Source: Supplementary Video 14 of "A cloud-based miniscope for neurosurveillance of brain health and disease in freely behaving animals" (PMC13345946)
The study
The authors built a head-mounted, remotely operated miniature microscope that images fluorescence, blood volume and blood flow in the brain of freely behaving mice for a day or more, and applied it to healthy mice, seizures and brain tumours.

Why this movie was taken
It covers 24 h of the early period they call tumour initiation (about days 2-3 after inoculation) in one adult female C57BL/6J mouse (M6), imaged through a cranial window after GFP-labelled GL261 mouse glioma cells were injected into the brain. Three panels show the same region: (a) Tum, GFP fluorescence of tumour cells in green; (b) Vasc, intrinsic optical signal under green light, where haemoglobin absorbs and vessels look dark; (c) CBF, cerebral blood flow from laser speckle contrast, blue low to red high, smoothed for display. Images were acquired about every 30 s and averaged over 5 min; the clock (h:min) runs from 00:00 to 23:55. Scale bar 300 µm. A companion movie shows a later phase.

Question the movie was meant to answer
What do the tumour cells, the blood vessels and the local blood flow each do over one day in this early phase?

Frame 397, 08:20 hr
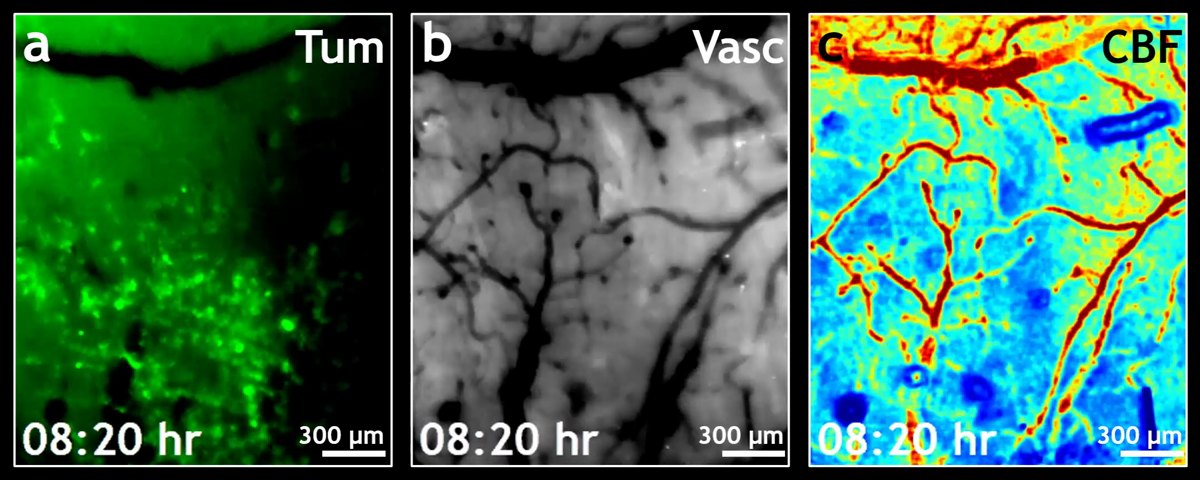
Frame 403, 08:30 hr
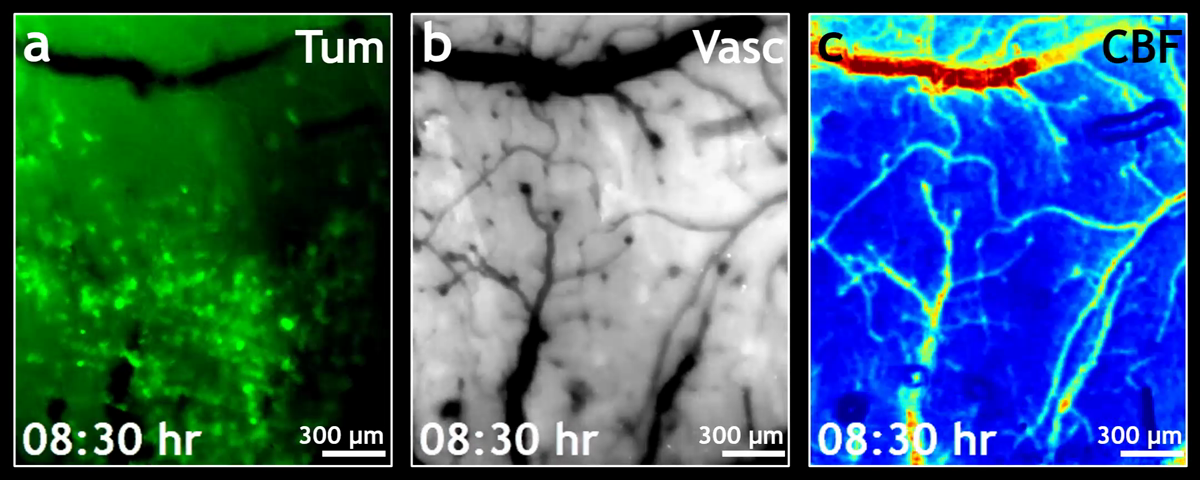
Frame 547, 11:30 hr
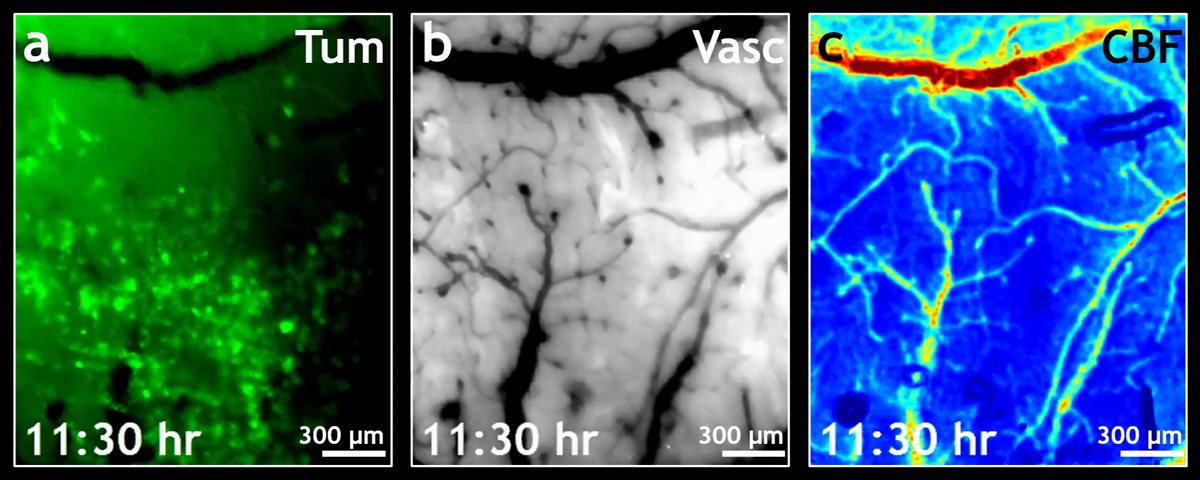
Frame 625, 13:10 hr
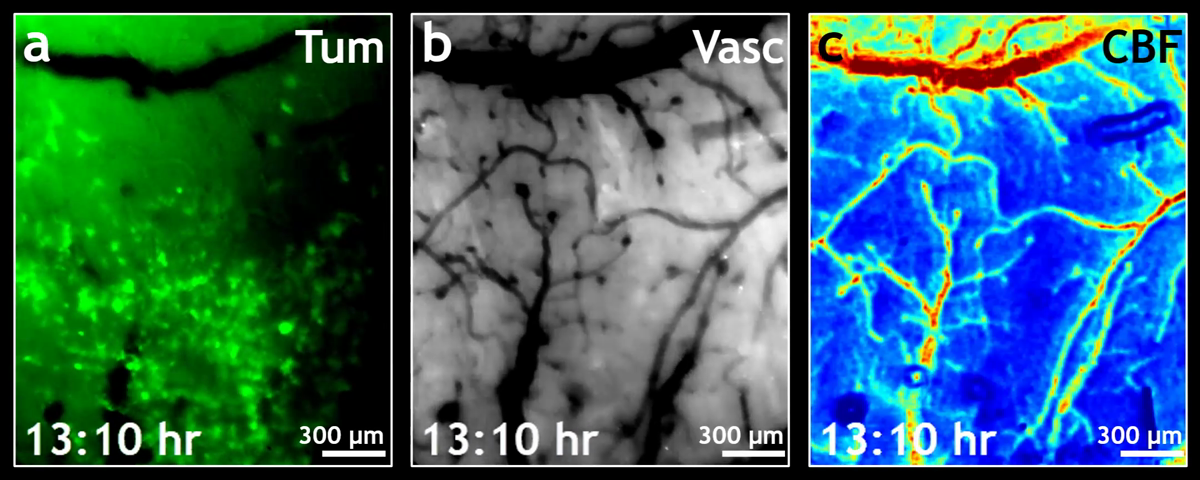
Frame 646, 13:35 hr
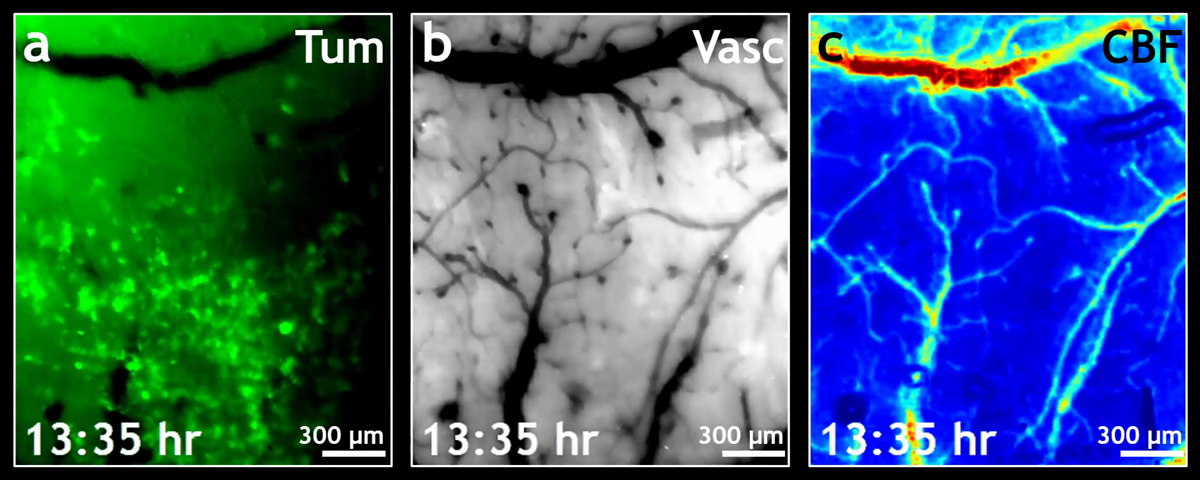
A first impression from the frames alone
Possible ordered vascular cycle: filling at low flow, then a flow surge, then pale vessels with residual flow. The frames show arterioles slowly refilling with flow still low (07:20-07:30) before the 07:45 surge, and filling with little added flow at 14:00 before flow rose at 14:10-14:15 over paling vessels. Filling with little flow also occurs at 02:25, 17:15 and 18:35. Established knowledge: NREM sleep dilates cortical arterioles moderately in mice, REM dilates them strongly, and waking constricts them. Inference: plotted against each other, flow and blood volume may trace a loop in a preferred direction (NREM, REM, wake), so a two-channel haemodynamic signature could read brain state from this microscope without electrodes. Rises that start with flow (05:35, 20:50) run the other way and may be a separate, arousal-led class.

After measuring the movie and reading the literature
Blood flow splits by activity, without ordered cycle
Over one day in a mouse with an early brain tumour, blood volume and blood flow did not rise and fall in a fixed order; instead, in all 21 bouts of movement, flow was higher than the same volume signal predicted when the animal was still.

What cannot be tested comes first: this mouse has no EEG, EMG or sleep score, and the movie holds only 5-minute averages. Sleep stages, and any ordering faster than about one to two minutes, are out of reach.

The first reader saw vessels fill at low flow, then a flow surge, then pale vessels, and proposed a NREM-REM-wake loop. The single events are real. At 07:00-07:30 tissue darkened while flow stayed low, both jumped at 07:45, and both fell by 07:50. At 14:00 volume peaked, and flow peaked 10-15 minutes later over paling tissue. Vessel width follows the volume signal.

They do not add up to a cycle in this movie. Of 37 events, 15 are volume-first and 21 flow-first, and 27 peaks coincide. The test finds a 2.5-minute lag when one is added. The later-stage movie and one healthy movie also show no direction. One data set goes the other way: traces read from the healthy M2 dashboard show a weak volume-first lag, p 0.02-0.13. I therefore claim no loop for M6, not for mice in general.

The source paper already explains most surges. Fig. 6j plots flow with activity for this mouse and day; my digitised activity gives r 0.807 against the printed 0.80. The 14:05-14:15 surge is a movement bout. Volume is not raised before 19 activity onsets, and at offset volume and flow fall together.

What is left is a shift. In 21 of 21 active bouts flow lies above the still-time flow-volume line, 20 by more than 2 SD, while 10 of 11 still-time volume peaks stay on it. Partial correlation supports the shift on the later day (0.69, null 0.45) and in healthy M2 (0.36-0.49, null up to 0.27), but in M2 only 15 of 20 bouts are above and none by 2 SD. Lower volume at matched flow did not repeat (0 of 2). Held-out, volume adds nothing to flow for telling active from still time, so the proposed two-channel read-out fails for that contrast; REM against NREM is untested.

The cause of the shift is untested. Speckle motion is not excluded: one static spot is nearly unchanged, but a static bar rises. That the still-time peaks are sleep dilations is inference from published work, where REM dilates arterioles and waking constricts them.

Verdict: events real, ordered cycle unsupported, surges already reported as activity, and the sleep sequence already in print for diameter.

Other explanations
1. NREM-REM-wake loop (first reader), about 8% as dominant structure here. For: 07:20-07:50, 14:00-14:20, and the weak volume-first lag in healthy M2 (p 0.02-0.13; a plotted-trace offset of under 2 min could also give it). Against: 15 vs 21 events; no pre-onset filling; 14:05-14:15 is a movement bout; only 1 of 11 still-time volume peaks is followed by activity within 15 min (brief awakenings would be missed).
2. Movement lowering speckle contrast and faking flow, about 20% as main cause of the shift. For: the shift is defined by movement; a static bar rises 0.106 to 0.152, partial r 0.21. Against: a dark static spot is 0.024 in both states (ratio 1.04), though its partial r given tissue flow is also 0.21. Not excluded.
3. Lamp drift or display scaling, about 5%. Against: vessel width and contrast follow h; three detrending windows agree.
4. Oxygenation altering the single green band, about 10% for part of the shift; not testable here. In M2, where HbT comes from the authors' own calculation, the flow shift persists but is weaker.
5. Tumour-specific uncoupling, about 3%: no sham mouse; the shift also appears, more weakly, in healthy M2.

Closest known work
Nearest opened: PMC7758068 (Turner 2020, passages), head-fixed mice: HbT, arteriole diameter and laser Doppler flow rise in NREM (flow 14%) and more in REM (28%); arterioles return to baseline within seconds of waking; whisking changes flow 0.4%. Same: large dilations in still animals. Differs: sleep was scored electrically; here flow is highest during movement.
PMC9941497 (Bojarskaite 2023, passages): the ordered NREM oscillation, REM dilation and constriction on awakening, in arteriole diameter. This is the proposed cycle, already in print.
PMC13345946 (source, opened): flow follows activity.
Abstracts only: PMC6893036, locomotion raises cortical oxygenation; PMC9010417, locomotion changes haemodynamic responses.
Left as new: only the activity-shifted flow at matched volume over a day in a freely moving mouse; I found no paper plotting it, in open PMC titles and abstracts.

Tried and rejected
Loop direction by lag correlation, signed area at three block sizes and event counts at two thresholds: none significant in this movie. Injected lag control: works. Healthy dashboard loop test: weak volume-first, p 0.02-0.13 depending on resampling and block size. Pre-onset filling: absent, slightly reversed. Still-time peaks predicting activity within 15 min: 1 of 11. Two-channel classifier on held-out halves: no gain over flow alone. Among elevated points only: 0.891 vs 0.891 and 0.972 vs 0.981. Negative volume term: not repeated in Video 15 (0.04) or Video 7 (-0.02 to 0.02). GFP panel as independent volume channel: follows flow (0.66) more than volume (0.45) and is probably divided by the IOS image, so unused. First segmentation gave 305 segments and was replaced by clock reading.

